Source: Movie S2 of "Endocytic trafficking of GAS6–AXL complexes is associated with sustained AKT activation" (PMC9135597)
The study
The authors treat cultured human cancer cells with GAS6, the ligand of the receptor tyrosine kinase AXL, and examine how the receptor is taken up, where it travels inside the cell and how this relates to signalling.

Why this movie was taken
To look at AXL together with a component of clathrin-mediated endocytosis in living cells. A serum-starved LN229 glioblastoma cell expresses AXL-EGFP (green) and mCherry-PICALM (red by its fluorophore; PICALM is a cytoplasmic adaptor protein of clathrin-mediated endocytosis). Overlap appears yellow. Single panel, TIRF microscopy, which shows only the region next to the coverslip; images were deconvolved. One image every 20 s; the printed clock runs from 1:00 to 10:00 min. GAS6 was added about 1 min (± 30 s) before the first image. Scale bar 20 µm.

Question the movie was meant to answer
How are the AXL and PICALM signals distributed relative to each other near the cell's lower surface, and does this change over time after GAS6 addition?

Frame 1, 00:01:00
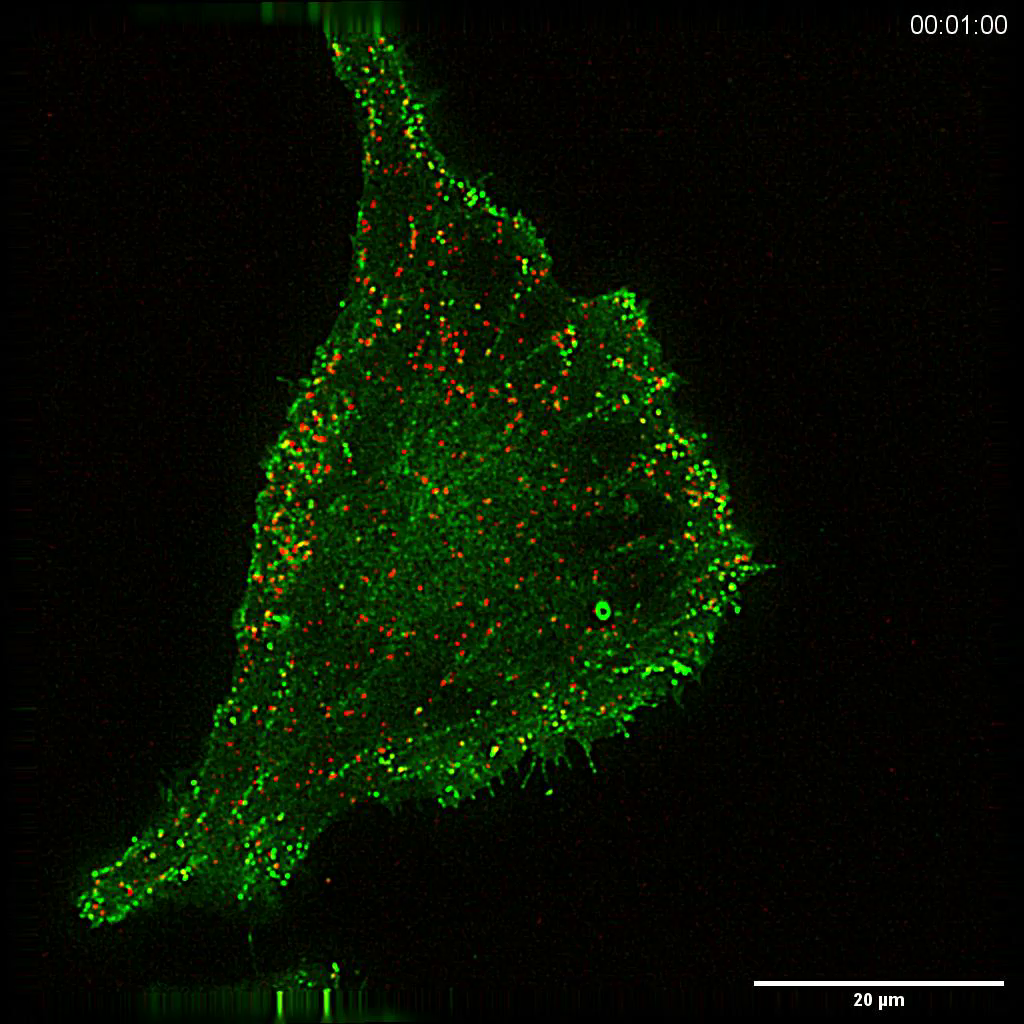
AXL is a receptor tyrosine kinase in the plasma membrane; GAS6 binding brings receptors together, activates their kinase domains and promotes uptake. One route in is the clathrin-coated pit, where PICALM binds PI(4,5)P2 and clathrin on the cytoplasmic side, helps curve the membrane and sorts certain SNAREs into the bud. In other cells such pits typically last from tens of seconds to a couple of minutes, so one image every 20 s should catch many for only a few frames. The experiment asks whether ligand-bound AXL gathers at PICALM sites or elsewhere.

This serum-starved glioblastoma cell has already had GAS6 for about a minute, so there is no unstimulated baseline. AXL is spread through the ventral membrane, extends into the fine protrusions and is concentrated in bright puncta along the cell margins and in the tapering processes. PICALM marks discrete spots, probably coated structures, across the whole adherent surface. Under the cell centre most carry little AXL above the diffuse level; at the margins the two often coincide or sit side by side, yet many AXL puncta lack PICALM. One AXL-lined ring, about 1.3 µm across and without PICALM, is too large for a coated vesicle; it may be a macropinosome, but a single frame cannot show its origin.

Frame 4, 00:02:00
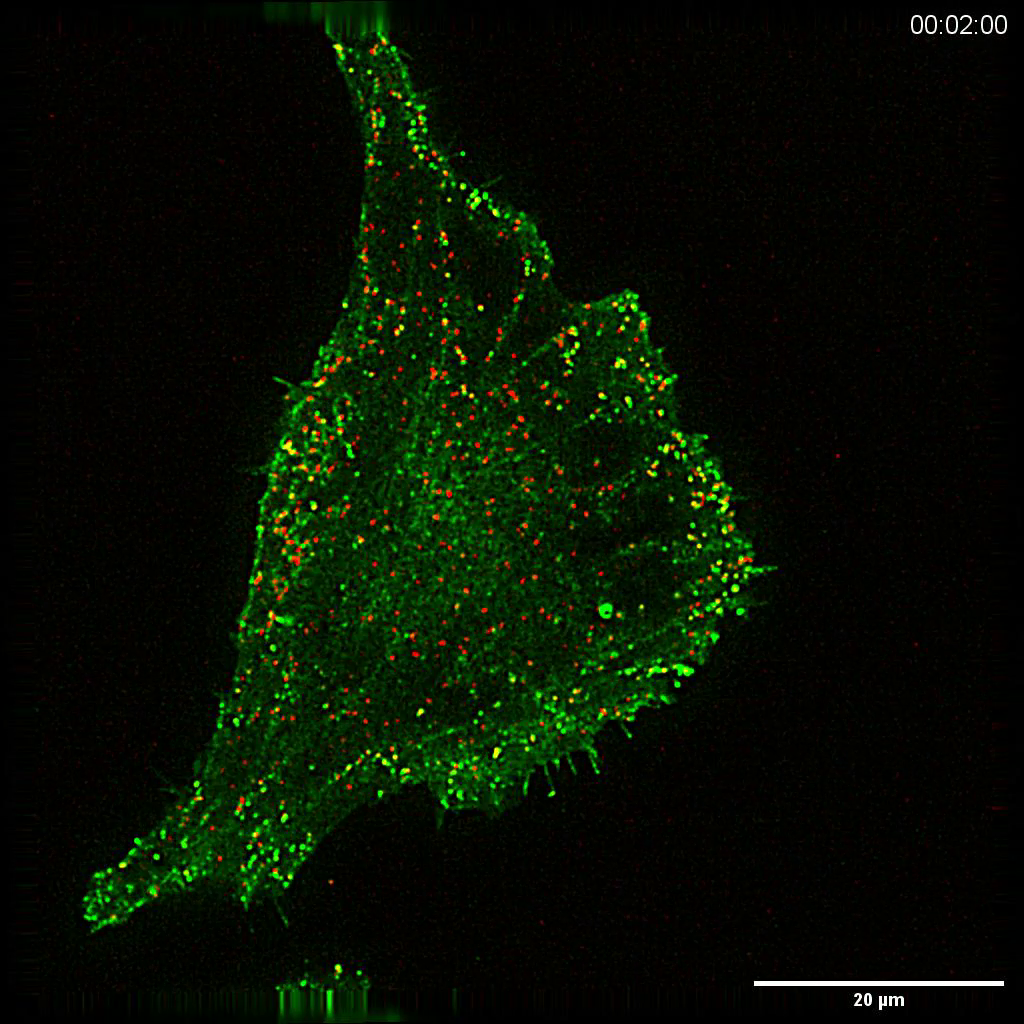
PICALM sites are turning over within the minute. Beneath the cell centre many spots vanish and others appear between images while overall coverage stays similar, as expected if coated pits assemble and disassemble. About four in five central sites still show little AXL above the diffuse membrane level, so GAS6 has not visibly drawn the receptor into every pit.

Along the margins, AXL and PICALM now coincide more often: the share of PICALM spots carrying an AXL punctum rises from about 43% to 53%. PICALM itself has hardly dimmed, while AXL at its sites has brightened, so loading of receptor into pits fits better than loss of adaptor. A few double-positive puncta near the lower margin persist all minute, suggesting longer-lived coated structures or clusters; many AXL puncta still lack PICALM.

The AXL-lined ring stays in place while its lumen narrows, mostly within the first 20–40 s. A shrinking macropinosome would fit, but so would a compartment shifting within the thin TIRF layer. PICALM does not visibly gather on it.

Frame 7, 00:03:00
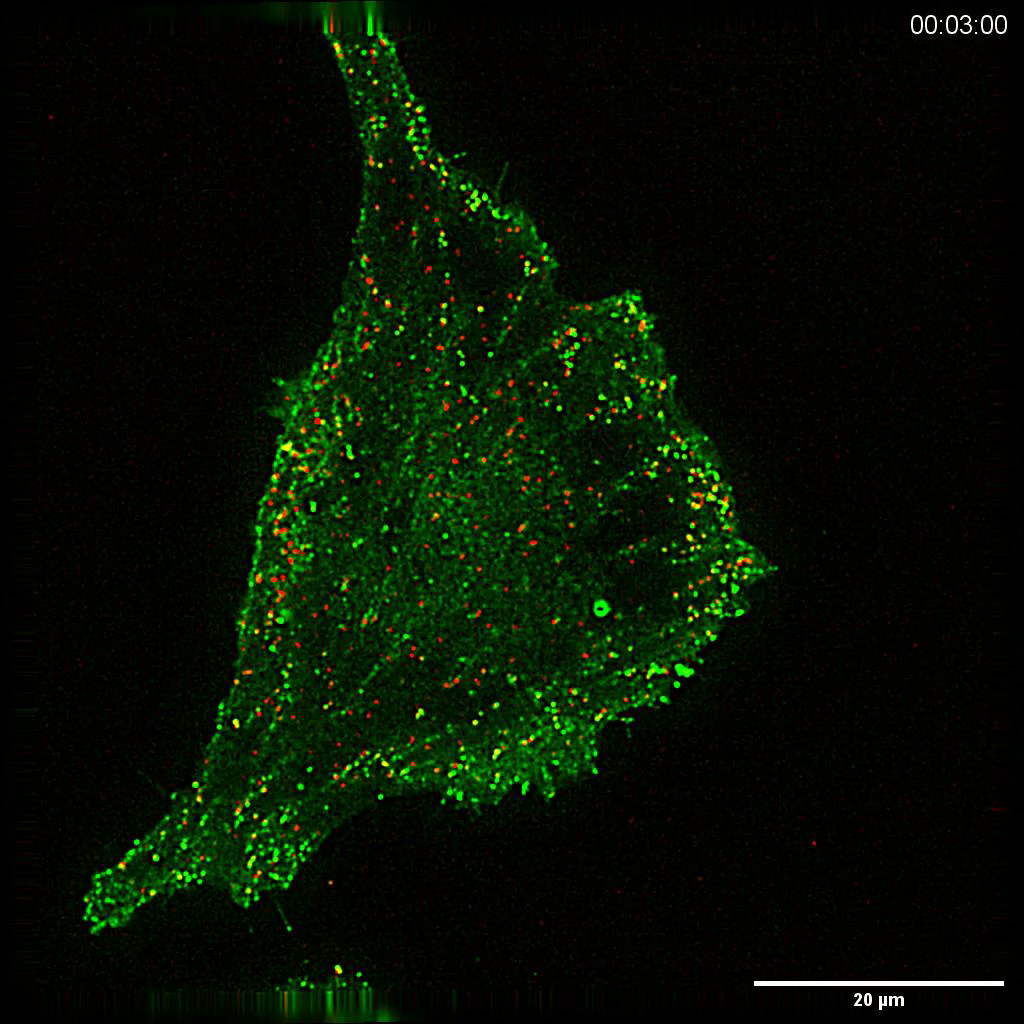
The cell is now pushing its edge forward in places. Along the lower margin, where thin spikes stood apart a minute ago, AXL-bearing membrane has spread between them, mostly in the last 40 s. A similar web fills in around the spike on the convex side. Actin polymerization, not labelled here, probably drives this; in breast cancer cells GAS6–AXL signalling feeds a NEDD9 pathway that promotes Rac1-dependent migration [PMC7368075], but without a baseline GAS6 cannot be credited.

More AXL puncta now lie inside the margins, many new and without PICALM. They could be vesicles that have shed their coat, uncoated carriers or membrane clusters; no single pit can be followed through uncoating. Central PICALM spots keep turning over and look somewhat sparser, and the share that sit with an AXL punctum has begun to rise, from about a fifth to nearly 30%. Double-positive puncta remain commonest near the margins.

The AXL-lined ring narrows slightly further until 2:40, then is wider and open again at 3:00. This reversal weakens the idea that it is steadily shrinking; movement within the TIRF layer fits better.

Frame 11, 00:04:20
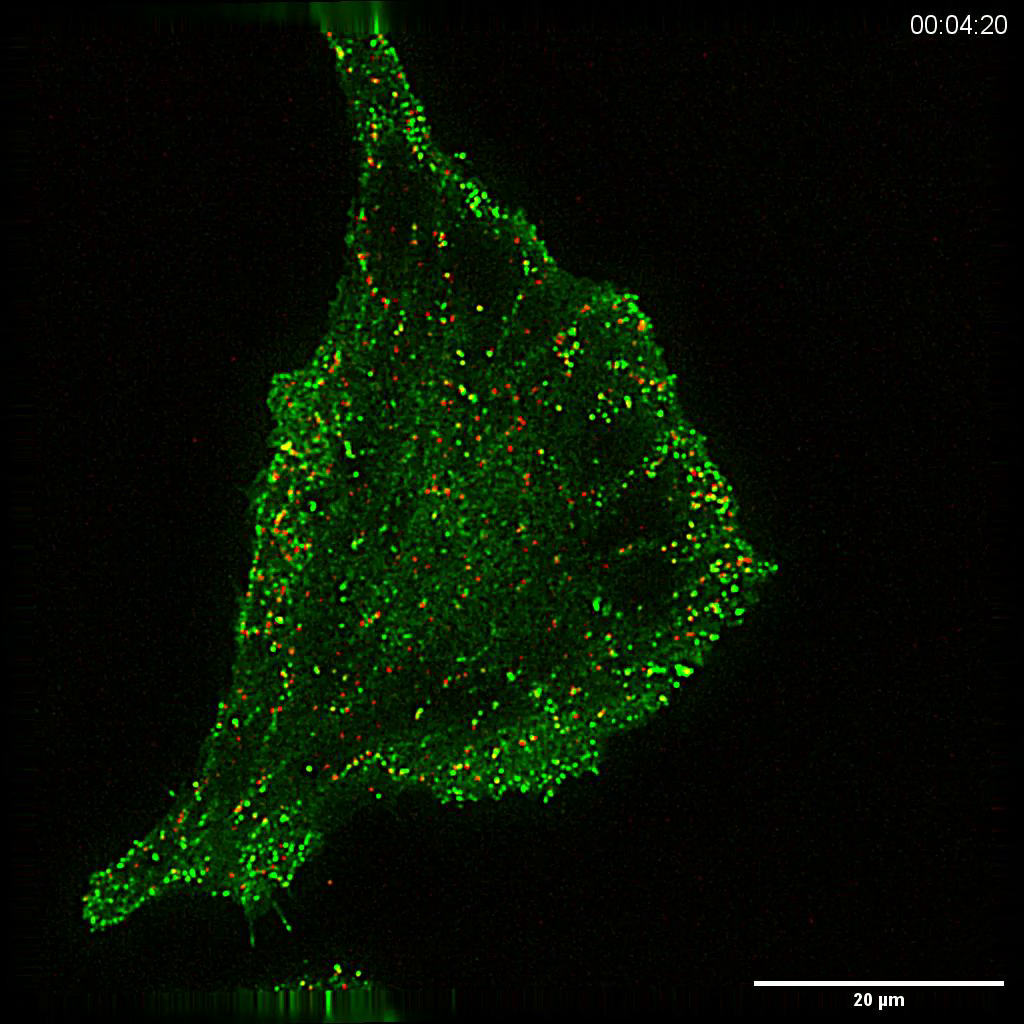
AXL is gathering into puncta beneath the cell and appearing at more PICALM sites: about 40% of central PICALM spots now carry an AXL punctum, against under 30% at 3:00. Loading of receptor into pits, or pits assembling at AXL clusters, would both give this. Several AXL puncta above the cell centre stay in place and shift from mostly AXL to AXL plus PICALM. At least one of these held PICALM until 2:40, lost it and regained it by 4:00, so adaptor comes and goes at a lasting AXL site and AXL-only puncta need not all be uncoated vesicles.

The cell keeps spreading in patches. On the straighter side, a thin AXL-bearing lamella flares around a few short spikes, widest at 4:00 and already slightly narrower at 4:20; on the convex side a notch between two lobes fills in from 3:20. Rac- and Arp2/3-driven actin assembly is a probable cause, though actin is unlabelled.

The AXL-lined ring fades sharply within 20 s, becomes a hazy patch by 3:40, then gives way to small AXL puncta at the same site, within about 0.5 µm. The compartment may have left the TIRF layer, but collapse or break-up into smaller carriers would also fit, and unrelated puncta cannot be excluded.

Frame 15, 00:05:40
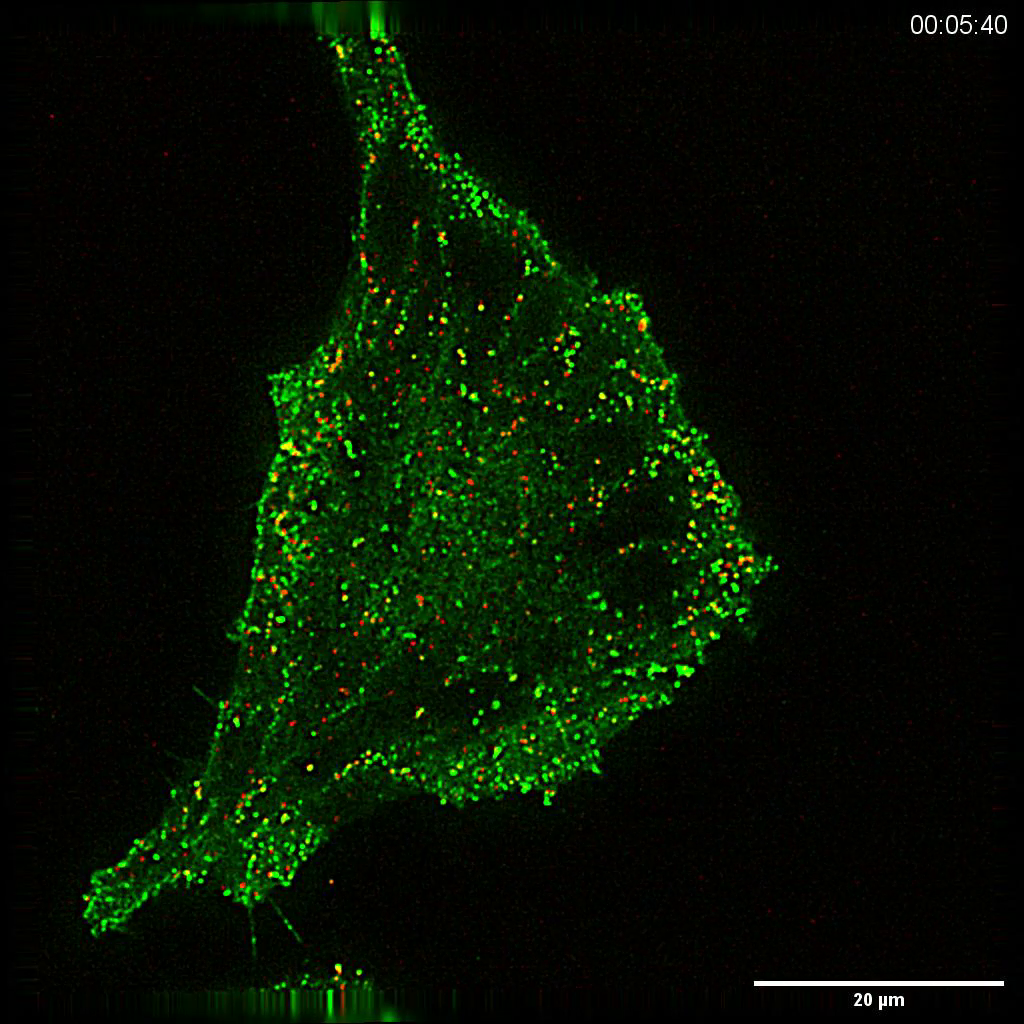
AXL is increasingly sharing sites with PICALM. Beneath the cell centre about 45% of PICALM spots now carry an AXL punctum, up from about a sixth at 1:00, because AXL puncta have doubled in number there while PICALM sites keep turning over. Most AXL puncta still lack PICALM. Several AXL clusters stay put throughout, including an elongated one inside the straighter side and a bright one on the convex margin, both with little PICALM. This immobility suggests membrane-anchored clusters or docked compartments more than freely moving vesicles. The double-positive row along the concave lower edge also persists. AXL shows more faint rows along the cell's long axis, perhaps following membrane ridges or stress fibres.

From 5:00 AXL puncta begin to multiply at the base of the upper process, where few of them carry PICALM.

Net spreading has stopped, and the edge now trades local losses for local gains. On the straighter side, the recent lamella pulls back between its anchored points, leaving a sharp corner and a concave margin; thin fibres exposed nearer the lower process are probably retraction fibres. The lower lobe bulges and withdraws, while the filled notch on the convex side and the edge above it still advance slightly, and two thin spikes beside the lower process lengthen. Weaker actin assembly and myosin pull could both contribute where it retracts, though neither is labelled.

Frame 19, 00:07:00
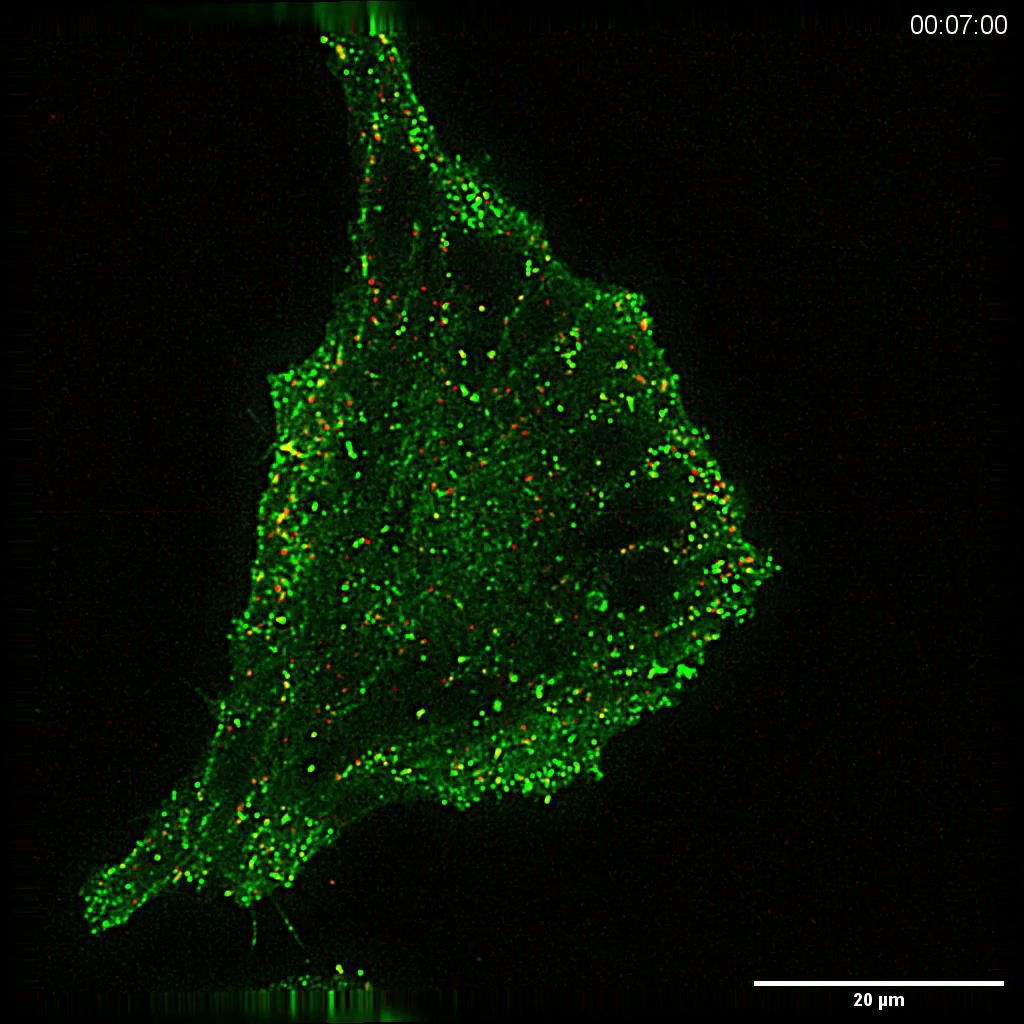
AXL keeps accumulating in clusters at the base of the upper process, where about 40 puncta now crowd a patch that held about 25 at 4:20, mostly with little PICALM. They could be receptor clusters in the membrane or docked endosomes. Elsewhere AXL still collects in long-lived clusters beneath the cell, while PICALM sites turn over around them; the elongated cluster inside the straighter side and the bright one on the convex margin remain PICALM-poor. About half of the central PICALM spots now sit with an AXL punctum, as many as in the previous minute.

The double-positive row along the concave lower edge stays, but many of its spots, and several inside the cell, now look more AXL-dominated. Adaptor leaving while AXL remains could explain this, but PICALM dims across much of the cell, so a focus change may contribute. A bound speck beside the cell keeps its PICALM signal, which argues against bleaching as the main cause. The frames do not establish uncoating or a loss of true overlap.

At 6:00 AXL puncta inside the convex side resolve into a ring about 1.5 µm across, without clear PICALM, at the site where the first ring faded. The same compartment returning to the TIRF layer would fit, as would a new macropinosome or a membrane fold.

The edge is now fairly steady. Fine spikes, probably filopodia or exposed retraction fibres, come and go, without broad protrusion.

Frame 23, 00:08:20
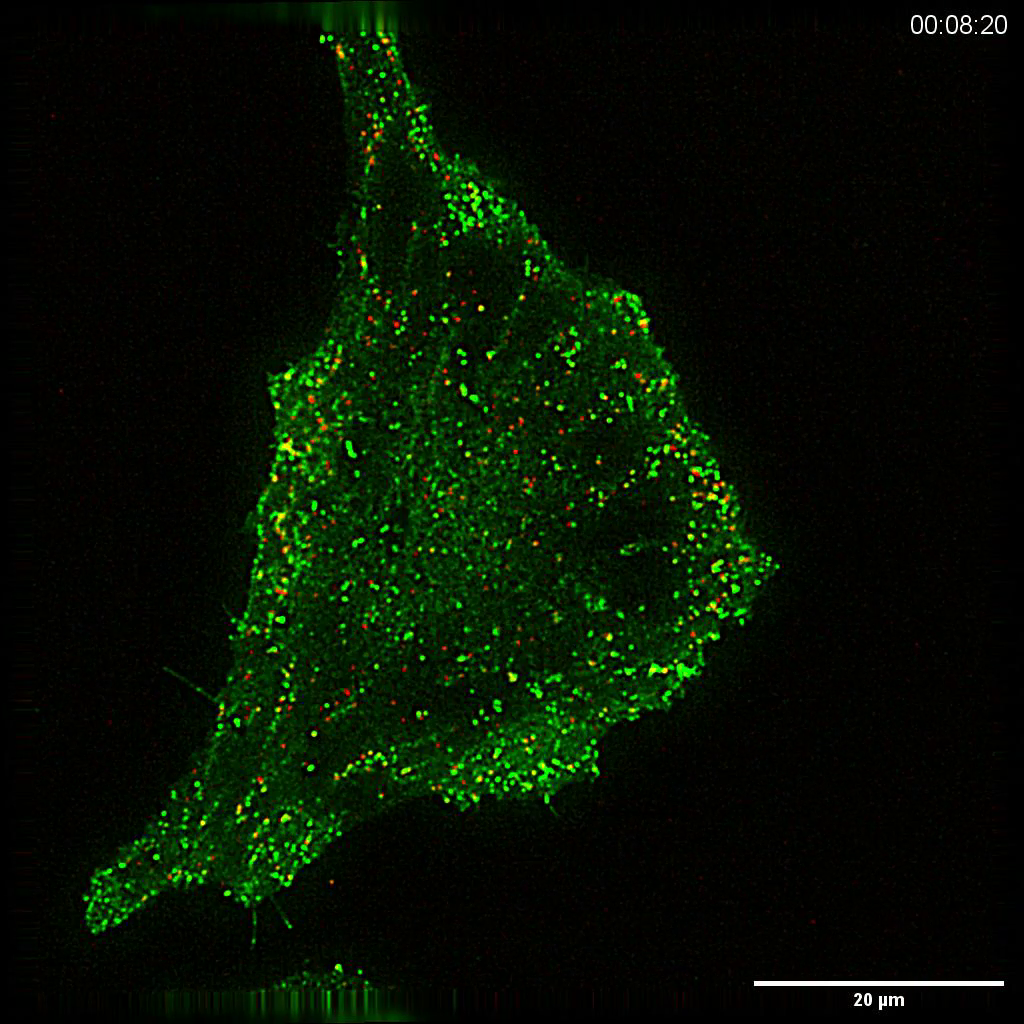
AXL is staying in stable clusters at the cell base while PICALM comes and goes. The row along the concave lower edge regains mixed AXL and PICALM signal by 7:20 and keeps much of it, so the AXL-dominated look at 7:00 was not a one-way loss by uncoating or bleaching. Repeated adaptor recruitment at long-lived sites would fit, as would small focus changes. Central PICALM sites still turn over, and about half of them sit with an AXL punctum, far more than chance. The crowded AXL patch at the base of the upper process changes little and remains mostly PICALM-poor.

The AXL-lined ring on the convex side becomes irregular by 7:40 and is a patch of small puncta by 8:20. Break-up, collapse or departure from the TIRF layer could all explain this. Nearby, a row of mixed puncta becomes a narrow AXL-lined loop with little PICALM, perhaps a membrane fold or tubule.

A spike about 5 µm long becomes clear on the straighter side by 8:00. The edge there has not withdrawn, so a filopodium growing or settling onto the glass fits better than a retraction fibre. The spikes beside the lower process shorten over the same minute.

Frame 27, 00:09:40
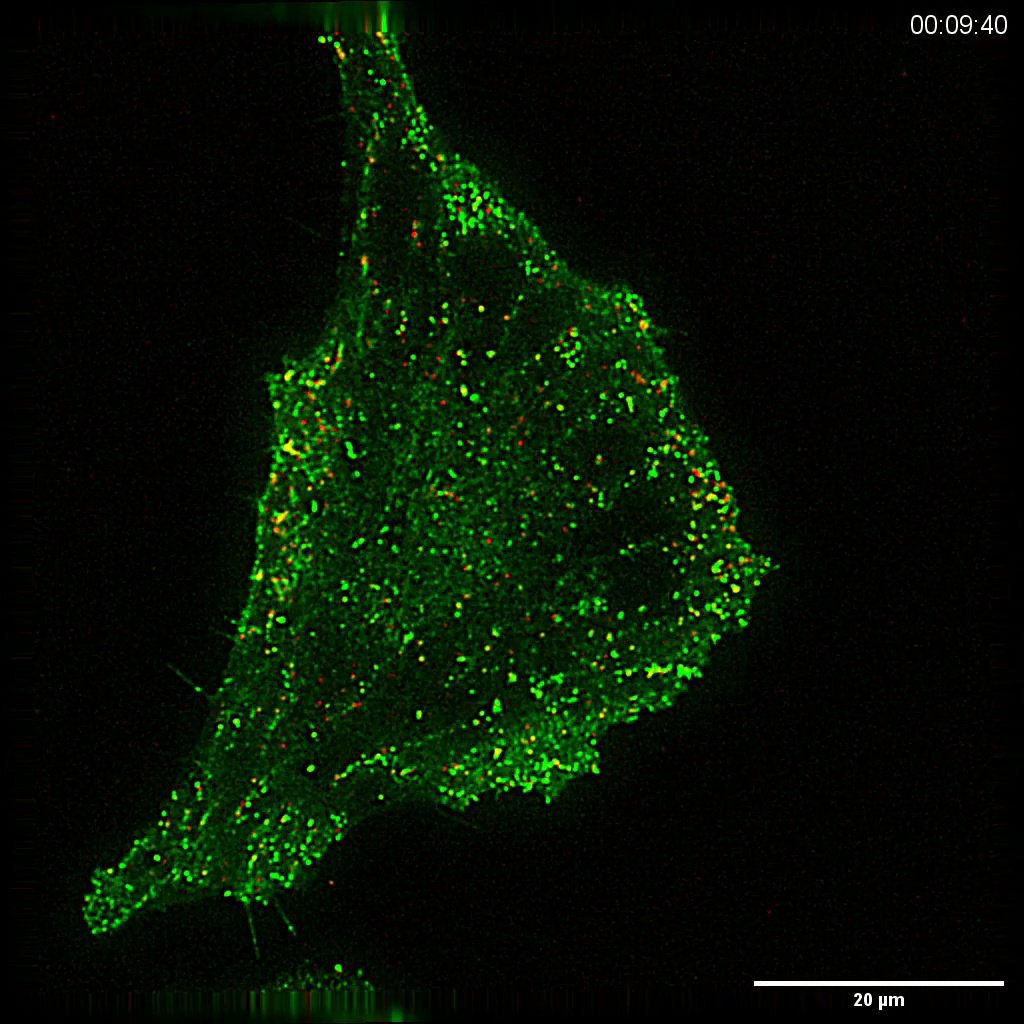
AXL still holds stable clusters at the cell base while PICALM forms, leaves and returns around them. Two neighbouring AXL clusters in the upper cell centre stay in place and shift from mostly AXL around 8:00 to mixed AXL and PICALM, most clearly at 9:20–9:40. Both already carried strong PICALM in the first two minutes, so this is renewed adaptor recruitment at a lasting site, not the first. Clathrin pits can form repeatedly at one hot spot, and long-lived plaques occur on the adherent surface of other cells [PMC2731173]; either would fit, though a pit forming beside a cluster would look the same. The elongated cluster inside the straighter side remains PICALM-poor. Central PICALM sites look weaker by 9:40, but more than half of them now sit with an AXL punctum, close to the share at the margins. Most AXL puncta still lack PICALM.

The narrow AXL-lined loop becomes a row of separate puncta by 8:40 and stays so, consistent with a fold or tubule collapsing or breaking up. The patch left by the neighbouring ring persists, so that compartment probably did not simply leave the TIRF layer.

Thin spikes beside the lower process lengthen again after 9:00 while the edge barely moves, suggesting local filopodial growth or settling rather than retraction.

